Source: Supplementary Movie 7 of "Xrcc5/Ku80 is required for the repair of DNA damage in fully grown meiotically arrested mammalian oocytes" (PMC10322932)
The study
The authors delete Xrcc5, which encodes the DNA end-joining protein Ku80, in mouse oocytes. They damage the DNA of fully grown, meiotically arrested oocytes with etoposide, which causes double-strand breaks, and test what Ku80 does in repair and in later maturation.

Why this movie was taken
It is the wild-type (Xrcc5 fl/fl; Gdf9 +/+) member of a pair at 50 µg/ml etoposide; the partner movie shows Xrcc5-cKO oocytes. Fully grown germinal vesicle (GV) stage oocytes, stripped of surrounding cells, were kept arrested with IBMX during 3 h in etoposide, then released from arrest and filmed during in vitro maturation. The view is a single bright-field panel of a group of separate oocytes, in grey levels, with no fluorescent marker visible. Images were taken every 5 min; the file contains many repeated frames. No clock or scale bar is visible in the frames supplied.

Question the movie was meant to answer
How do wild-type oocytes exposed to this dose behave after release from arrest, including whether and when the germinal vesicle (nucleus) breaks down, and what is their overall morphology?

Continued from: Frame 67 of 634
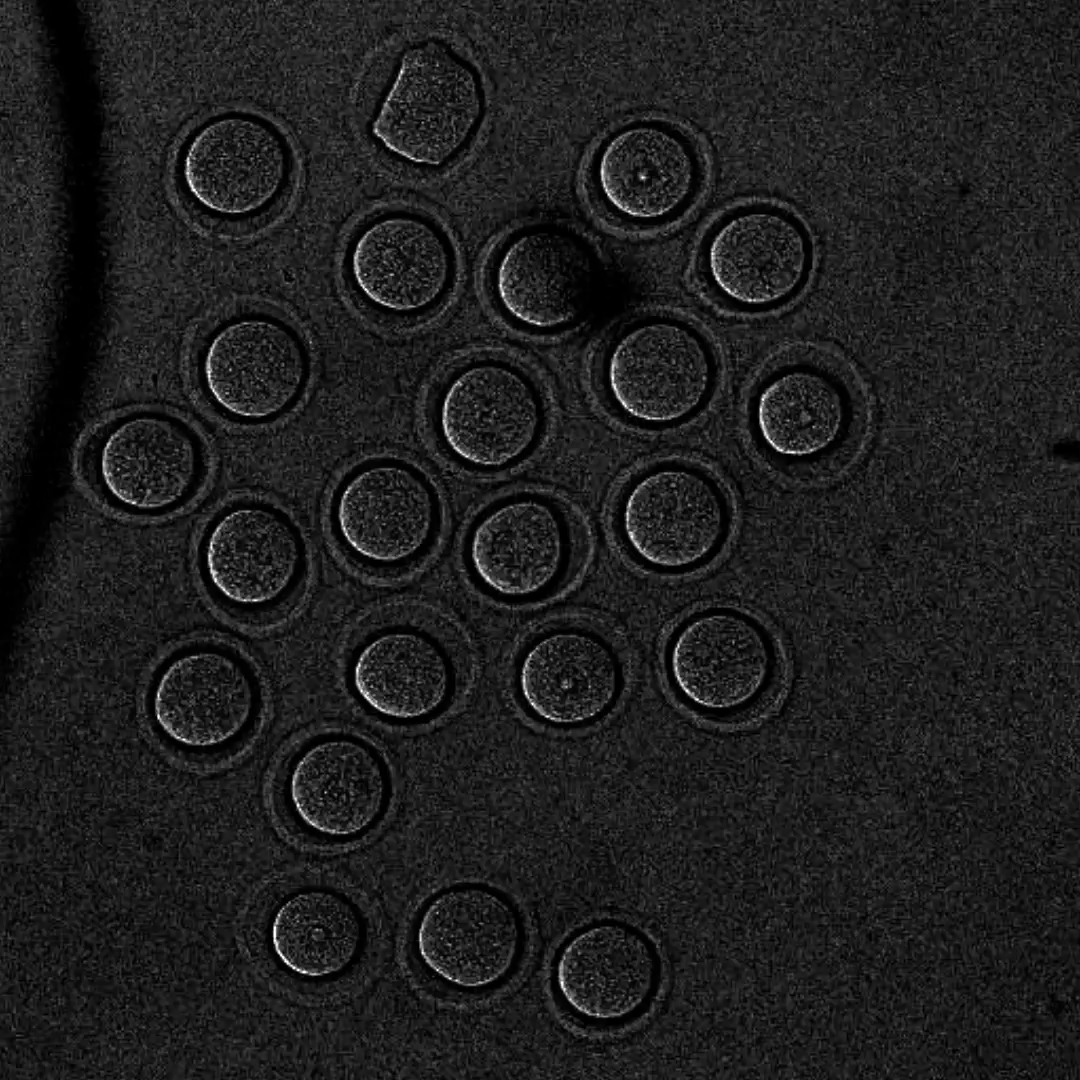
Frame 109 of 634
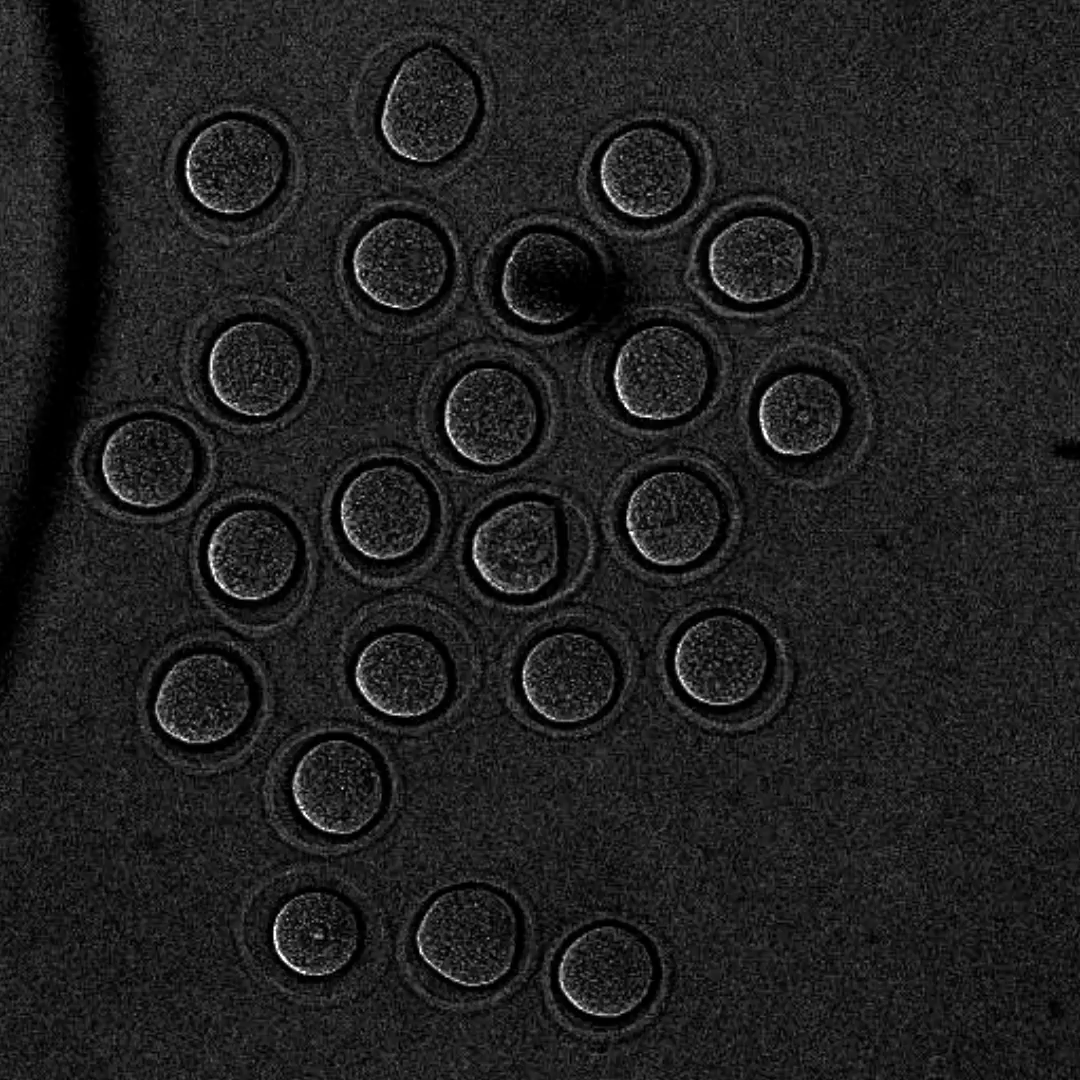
Meiotic resumption is now nearly complete, about two hours into filming. The oocyte just below the group's centre loses its nucleolus-like spot early in this interval. In the upper-right one the spot drifts toward the cortex and is gone at the end, so its germinal vesicle breakdown is provisional. Two cells keep spots, including the small lowest-row oocyte, whose faint spot is now clear. Both are the smallest oocytes in the group, so incomplete growth and low CDK1-cyclin B capacity could explain their delay as well as a damage checkpoint.

Cell shape is now changing in both directions. The angular topmost oocyte progressively loses its corners, while the off-centre cell flattens again, so its earlier rounding was not lasting recovery. The middle cell of the lowest row and one or two toward the upper right also become less circular. Mouse oocytes are known to lower cortical tension in meiosis I, as Arp2/3-driven actin thickening excludes myosin-II from the cortex (PMC7125192). That probably contributes, and untreated wild-type oocytes in the same study become dented and angular at this stage, some more strongly, so such shapes need not mean etoposide damage. No polar body or spindle is clearly resolved.

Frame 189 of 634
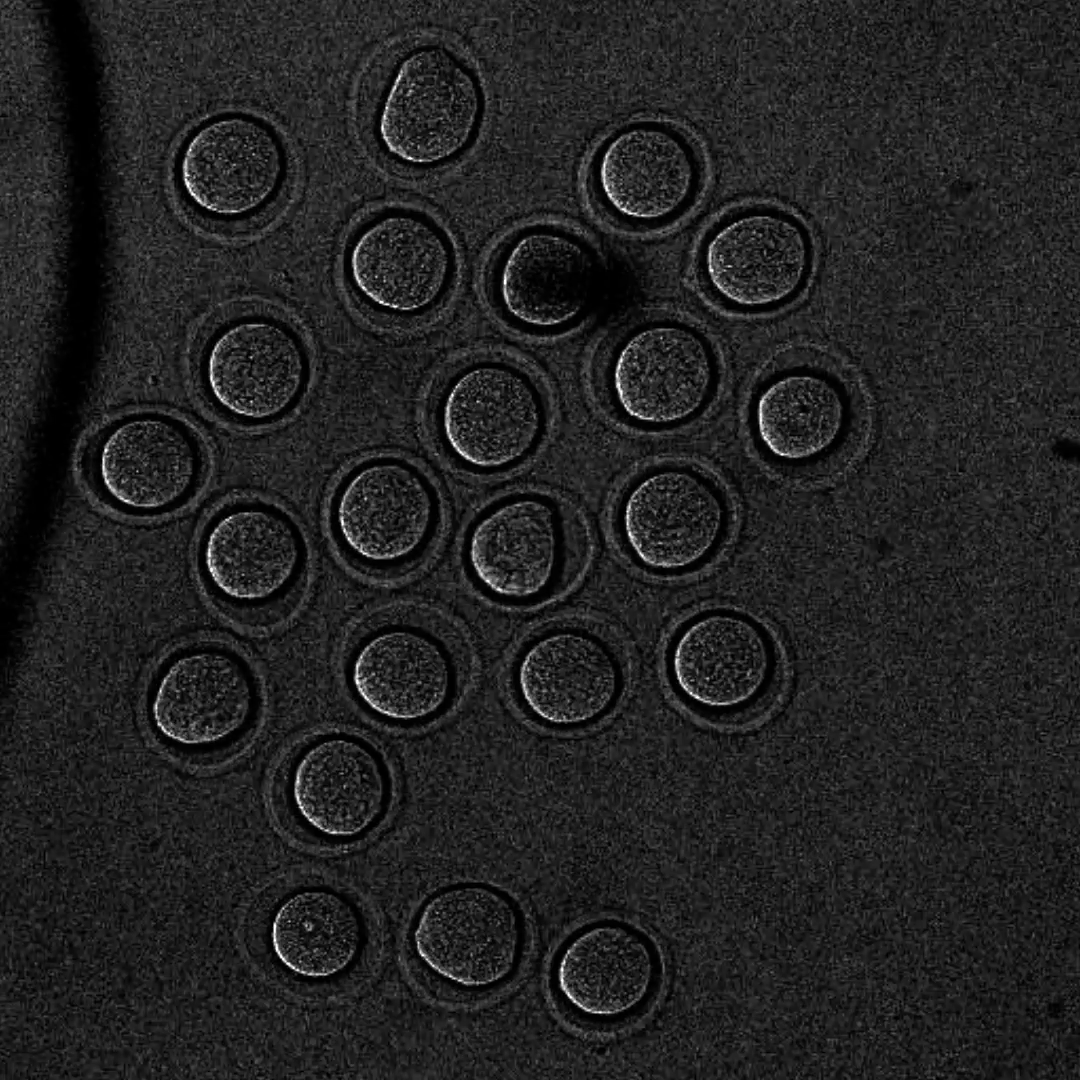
Most oocytes are now probably in prometaphase I, the long phase in which a spindle assembles around the released bivalents and kinetochores build stable attachments. Nuclear state has settled: no nucleolus-like spot returns in the cells that lost theirs, including the upper-right oocyte, which supports its provisional germinal vesicle breakdown. The two small oocytes, one at the group's right edge and one in the lowest row, still keep spots that shift slightly and vary in clarity. At nearly four hours they are far behind their neighbours, though slow entry and stable arrest cannot yet be told apart.

The cortex remains soft in several cells. The off-centre oocyte loses its sharp upper corner but keeps a flattened face, the topmost one gains a shallow dent, and the middle cell of the lowest row becomes more pointed on one side. These slow changes fit reduced cortical tension, and no cell fragments or shrinks.

No polar body or clear spindle is visible. Since anaphase I normally comes many hours after breakdown, this absence cannot yet be called a damage-induced spindle-checkpoint arrest.

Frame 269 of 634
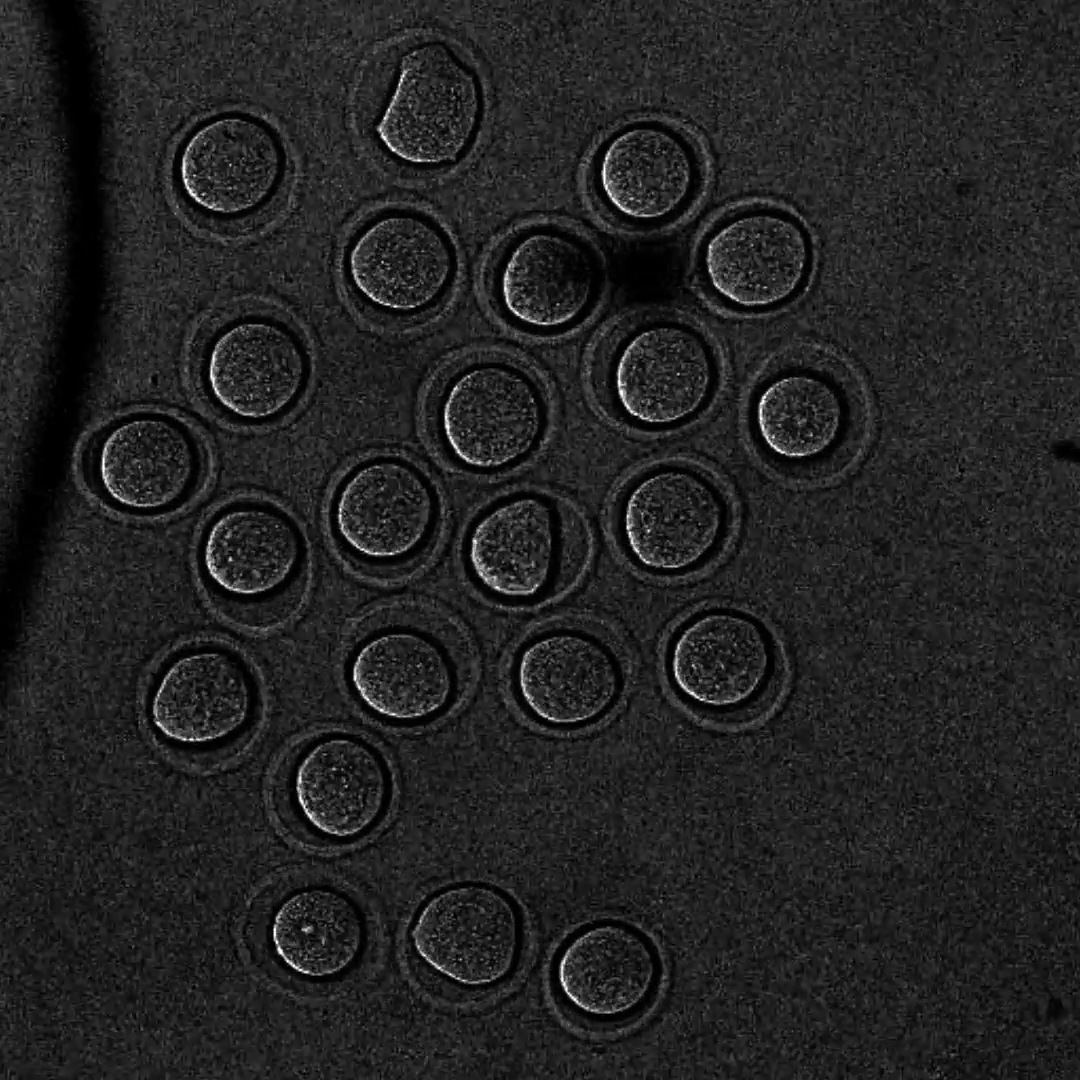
The oocytes remain in a long meiosis I without visible division, while a few lose their normal round shape. The topmost cell changes most: its shallow dent deepens steadily into a concave face with sharp corners, and another corner forms near its base late in the interval. The off-centre oocyte's flattened side becomes straighter, and the middle cell of the lowest row stays pointed.

A soft cortex alone should not create a hollow with sharp rims. Something probably pushes or pulls on it locally: a clear bleb in the perivitelline space, actomyosin, or fluid loss. Untreated wild-type oocytes in the same study develop similar hollows and points at this stage, some with a transparent bleb visible inside the zona, and still divide later. A bleb on a softened cortex is therefore plausible here, though none is resolved, and the hollow is not a sign of etoposide damage by itself.

Both small oocytes, in the lowest row and at the right edge, keep nucleolus-like spots and so probably remain at GV stage; the right-edge spot is fainter but stays central. No polar body is evident. At a little over five hours of filming, none would be expected even in undamaged cells.

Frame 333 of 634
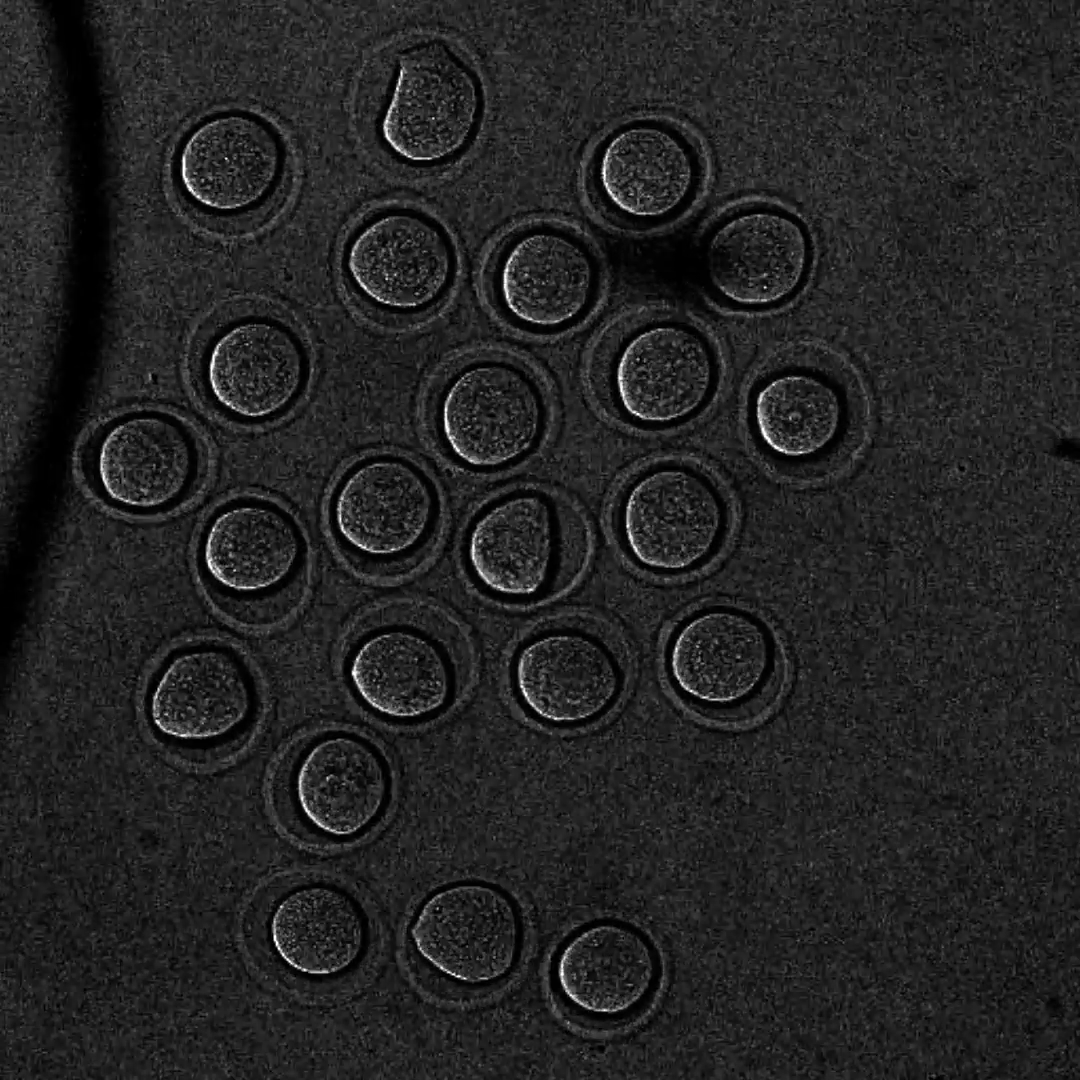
Meiotic resumption has probably extended to the small lowest-row oocyte. Its nucleolus-like spot, clear in the preceding hours, disappears abruptly early in the interval, about 5.5 hours into filming, and stays absent, suggesting a very late germinal vesicle breakdown. Slow build-up of CDK1-cyclin B in a small cell or eventual escape from a damage checkpoint could explain the delay. The small right-edge oocyte keeps a central spot, so it is probably the only cell still at GV stage.

The others remain in meiosis I, with no polar body. In several, most clearly the oocyte just below the group's centre, granules now outline a rounded inner domain. In mouse oocytes, ER-like vesicles and mitochondria are known to collect around the meiosis I spindle (PMC6959240), so this is probably the spindle region, though no spindle is resolved. The central oocyte gains a tiny refractile body at its cortex; it is far smaller than a normal polar body and forms without cleavage, so a small bleb or vesicle is likelier.

The topmost cell blunts its lower corners but keeps a sharp upper one, and the off-centre cell stays D-shaped. Because corners both form and relax, reversible forces on a soft cortex seem likelier than progressive collapse, and no cell fragments.

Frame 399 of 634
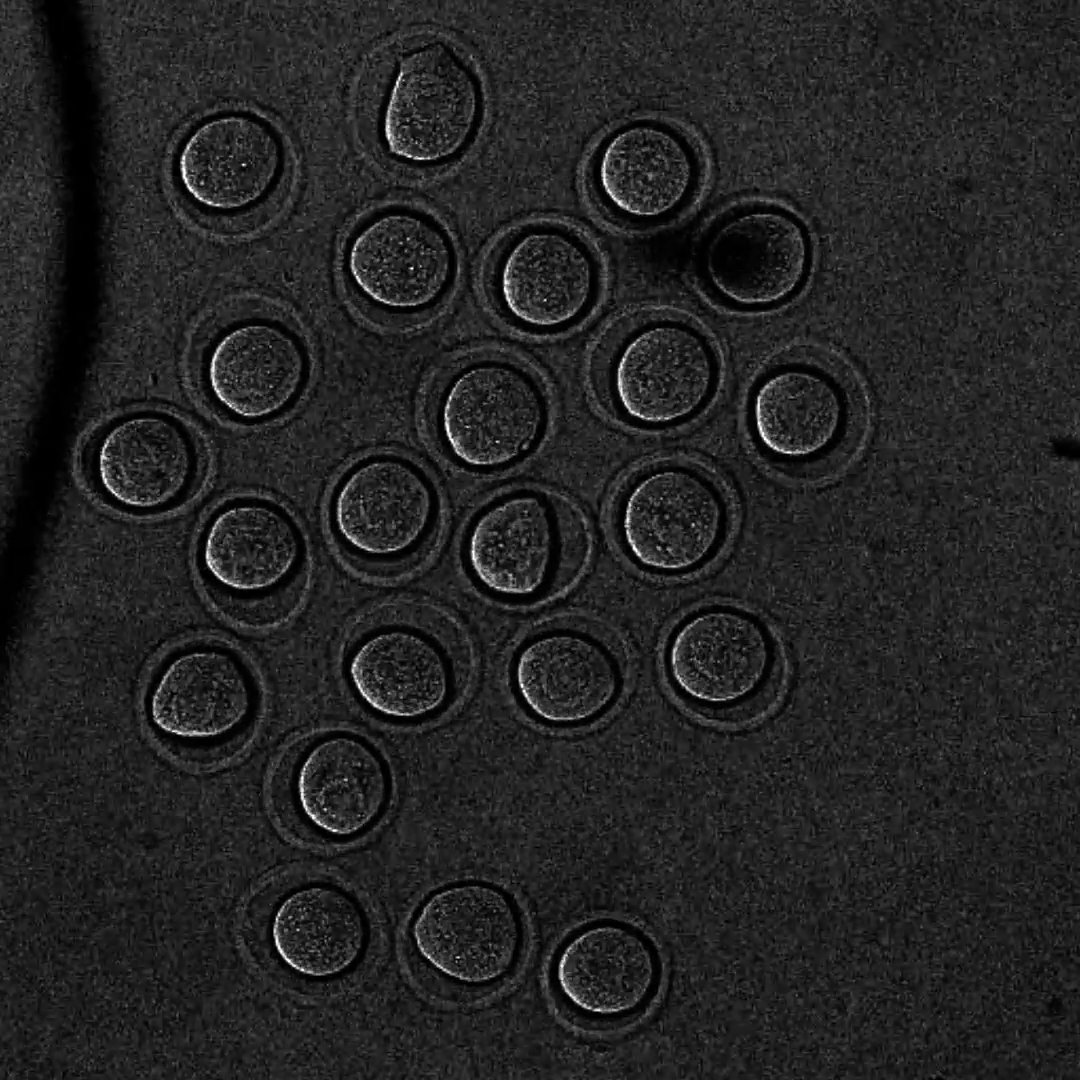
Meiotic resumption now probably includes the last holdout. The small right-edge oocyte's nucleolus-like spot stays central until about 6.8 hours of filming, then fades within a few images and does not clearly return, suggesting very late germinal vesicle breakdown. If it holds, nearly every oocyte has resumed meiosis despite etoposide.

The others appear to remain in meiosis I. The granule-bounded inner domain becomes easier to see in more cells, including the topmost. In the oocyte above the lowest row it is off-centre and edged by a coarse curved band. Organelles gathering around a spindle would look like this, but no spindle is definable. The same kind of domain appears in untreated wild-type oocytes before they divide, so it suggests these cells have built a meiosis I cytoplasm rather than stopping at breakdown. The tiny cortical body on the central oocyte persists in one place without growing, so it is not an emerging polar body.

The topmost cell's hollow partly fills into a straight, angular face, and the lowest-row middle cell's point blunts, which supports reversible cortical forces. The upper-right oocyte's darkening is a drifting out-of-focus shadow, not cell death.

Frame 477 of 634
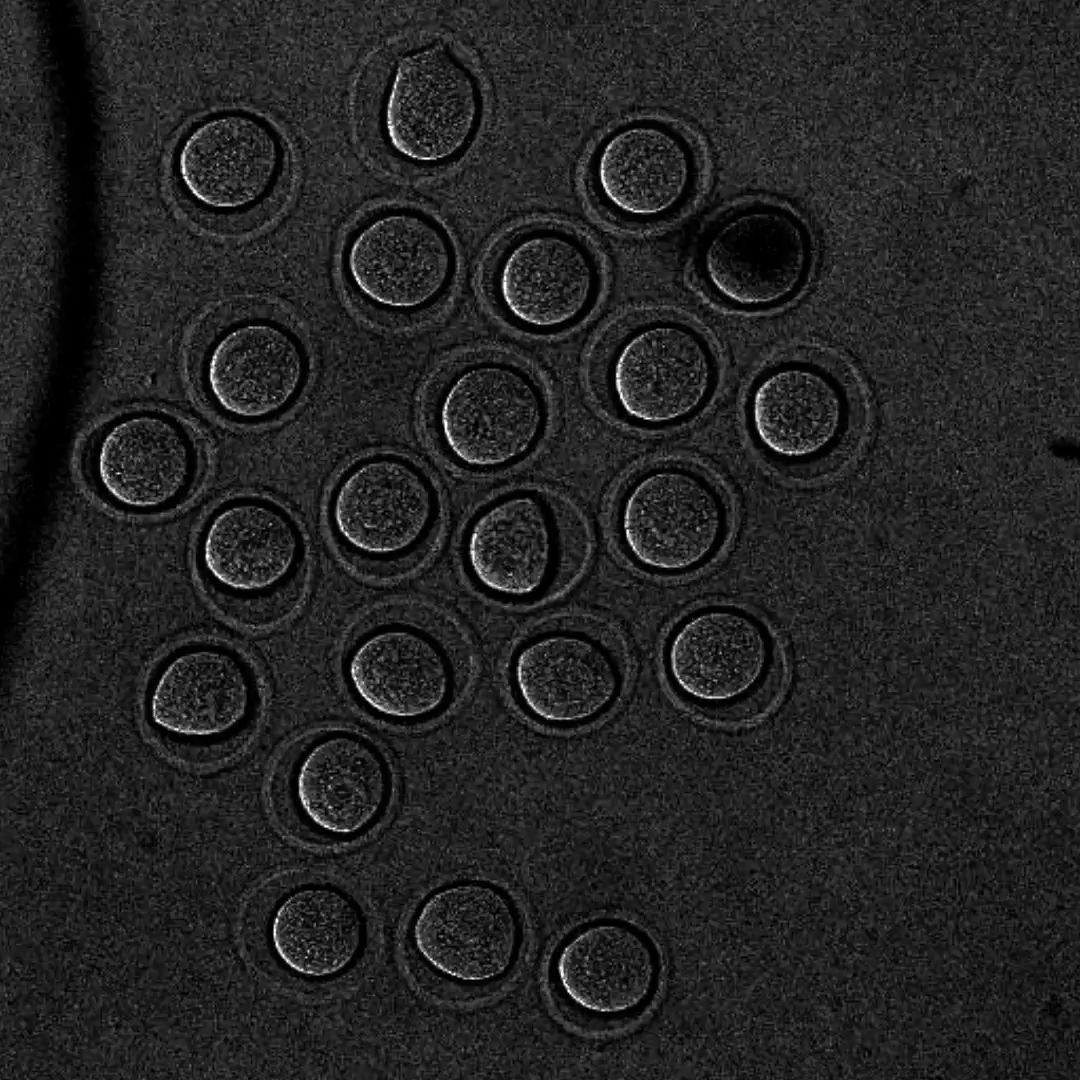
The oocytes remain undivided, probably in meiosis I, but about nine hours into filming this is not yet abnormal. No polar body appears in any perivitelline space. Untreated mouse oocytes finish meiosis I over roughly 11 hours after nuclear breakdown (PMC4659839), and in the untreated wild-type movie of this study only one of 12 is starting to divide by now. DNA damage is known to hold mouse oocytes in meiosis I through the spindle assembly checkpoint (PMC4659839, PMC4667640), but simple timing would still explain what is seen.

The central oocyte's tiny cortical body shrinks and is barely visible at the end, so it was no polar body. The granule-bounded inner domain persists in several cells without moving convincingly to the cortex. The small right-edge oocyte still lacks a convincing nucleolus-like spot, supporting its late breakdown.

The topmost cell loses its basal corner and rounds below, but keeps a flat to slightly hollow upper end with two points, as if something clear pressed on it there. The off-centre cell stays D-shaped. No cell fragments, so there is no overt cell death.

